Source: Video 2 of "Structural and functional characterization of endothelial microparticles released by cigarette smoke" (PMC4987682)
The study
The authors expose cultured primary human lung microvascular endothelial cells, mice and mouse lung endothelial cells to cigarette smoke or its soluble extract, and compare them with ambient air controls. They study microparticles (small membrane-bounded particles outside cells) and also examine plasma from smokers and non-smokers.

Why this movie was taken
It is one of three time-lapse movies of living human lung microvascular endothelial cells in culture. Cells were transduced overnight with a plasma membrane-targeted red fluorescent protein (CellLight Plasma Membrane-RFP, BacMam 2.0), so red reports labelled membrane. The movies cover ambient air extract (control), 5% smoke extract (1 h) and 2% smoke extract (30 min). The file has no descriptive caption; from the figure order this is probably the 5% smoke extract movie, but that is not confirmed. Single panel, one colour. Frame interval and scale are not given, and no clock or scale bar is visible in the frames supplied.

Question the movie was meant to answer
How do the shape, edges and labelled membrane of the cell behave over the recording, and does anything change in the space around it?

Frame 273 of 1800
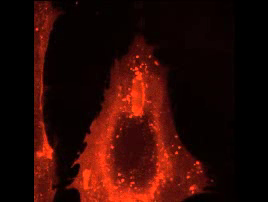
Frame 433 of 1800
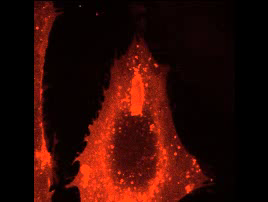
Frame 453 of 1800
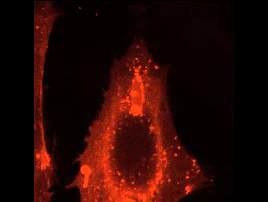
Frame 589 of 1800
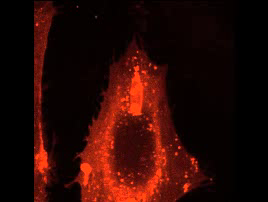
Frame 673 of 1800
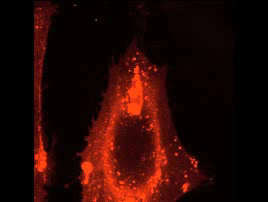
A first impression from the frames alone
Compact RFP-rich bodies could store membrane recovered from withdrawing margins. Seen: the bar swells into a bulb by 433-453, as the apex has withdrawn and before the lower-left corner goes. The margin then draws in until it runs along the bulb and stalk. The bulb stays saturated and smooth-edged even when the lamella dims. The neighbour's withdrawing corner also carries a dense patch that ends as a saturated wedge. Known: a spread cell that loses projected area must fold, internalise, thicken or shed its excess membrane. Inference: these bodies are local folds or bulk-endocytic stores. If so, much lost edge area is kept by the cell rather than released as microparticles.

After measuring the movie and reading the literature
Bright body predates retraction; storage role unproven
In one shrinking lung blood-vessel cell, a bright membrane-labelled rod is already present in the first frame, rounds into a bulb, and does not visibly enlarge while the nearby edge pulls in, although clipped pixels hide its contents and a patch in another smoke-treated cell does brighten for a while during retraction.

The test that would settle this, integrated label in the bulb as the edge withdraws, cannot be run: the body is clipped in red and green, and there is no organelle or surface-dye marker. What follows concerns one bulb in one cell and one neighbour patch.

The bulb is real. It is a short rod in frame 1, is hidden during a brightness surge, re-emerges, swells at one end and later becomes a teardrop. The margin comes in to meet it and the cell loses about 15% of projected area.

The order of events does not favour storage. The body exists before withdrawal. Its strict area rises early, from about 70 to 88 px at matched surround and to about 109 px by 300-380, only partly matched. That is a point for the first reader. But at frame 433 the corner and apex are still nearly full size; most of their measured loss follows, and over that time the outline stays at 104-135 px with no trend and strong dependence on local brightness. A 1.2-fold scaling alone changes area by a third. Outline is not content, so denser packing remains possible.

The neighbour does not help: its patch shrinks at the field edge and the final wedge enters from that edge hundreds of frames later.

The other movies cut both ways. In S3, also retracting, one unclipped patch, visible from frame 1, brightens from a peak of 167 to 242 and enlarges from 34 to 90 px while in-field cell area falls by a third; it then fades although the cell shrinks further. This is limited support for transient local gathering of membrane, though focus or thickness change could give it too. In the air control there are 9 bodies of at least 15 px at frame 31, and one new body condenses at the margin near frame 1500 and grows while cell area rises. Such bodies therefore need neither smoke extract nor net retraction.

I favour a pre-existing internal compartment loaded with the lipid-anchored reporter (about 50%), against a retraction-fed store (20%) or a ruffle or macropinosome (20%). Src-family lipid-anchored proteins do pass through Golgi and recycling endosomes; identity here is inferred.

The paper shows the body in Fig. 1D without comment. Reservoirs formed by area loss are known. Nothing here says how much membrane is kept rather than shed.

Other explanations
1. Membrane store fed by retraction, about 20% (raised after). For: early area rise in the bulb; in S3 an unclipped patch peak rises 167 to 242 while cell median falls 69 to 36. Against: the main bulb's rise precedes most corner and apex loss and its outline is then flat; the S3 patch fades while the cell shrinks further, and that rise could also be focus or thickness change, since lamella and nucleus dim together; the control makes a body during net spreading. Clipping means denser packing inside the main bulb is not excluded.
2. Ruffle, thick fold or macropinosome formed by local edge activity without need of net retraction, about 20%. For: one control patch condenses at 1471-1525 and grows 19 to 65 px (R>215, frames 1516-1786) with lamella brightness 136 to 124, local area 3,235 to 3,205 px and cell area 18,707 to 19,684 px. Against: the main rod is there in frame 1; no lumen can be resolved.
3. Debris or cell fragment on top, about 5%. For: the control has a saturated rod off the cell. Against: the body changes shape and moves with the cell.
4. Display or focus effect alone, about 5%. For: area follows brightness. Against: widening from 6 to about 10 px and the bulb shape persist across brightness levels.

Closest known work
Nearest: PMC4490354 (opened). After stretch release, excess membrane collects in 0.5-1 um reservoirs holding about 15% of projected area, resorbed in about 2 min; slow release instead gives membrane accumulation at the cell edge. Same: area loss with bright membrane accumulations. Different: those form because of area loss; the bulb here predates most of it. Left as new: at most, one long-lived bulb whose membrane content is unmeasured.
PMC11542918 (opened): micron-sized invaginations and macropinocytosis-like vacuoles in detached cells with disrupted actin. Different: suspended cells, drug, vacuoles resolved.
PMC5524651 (opened): Src-family proteins on recycling endosome/Golgi. Supports internal label; no retraction.
PMC4807848 (not opened, abstract opening): rounding cells store surface in bleb-like protrusions.
PMC3753550 (not opened, abstract opening): endocytosis-driven retraction of villous protrusions in fly epithelium.

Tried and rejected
My first submission said retraction-linked growth repeated in 0 of 2 movies and that S3 had no growing patch; that was by eye and wrong, corrected by a check. S3's relative measures (>2x cell median, integrated excess 1,690 to 15,521) partly reflect the falling median, so absolute peak and >120 px area are quoted. A check used the wrong region. A check's box cut the body and merged with lamella; its 0.84 correlation with cell area was discarded. Control and neighbour boxes were misplaced and redone. Green as an unsaturated proxy failed. Clipped share of cell signal rises 1.4% to 2.2%, mainly because total signal falls 37%; not evidence of transfer. Axisymmetric volumes depend on threshold and were not used.

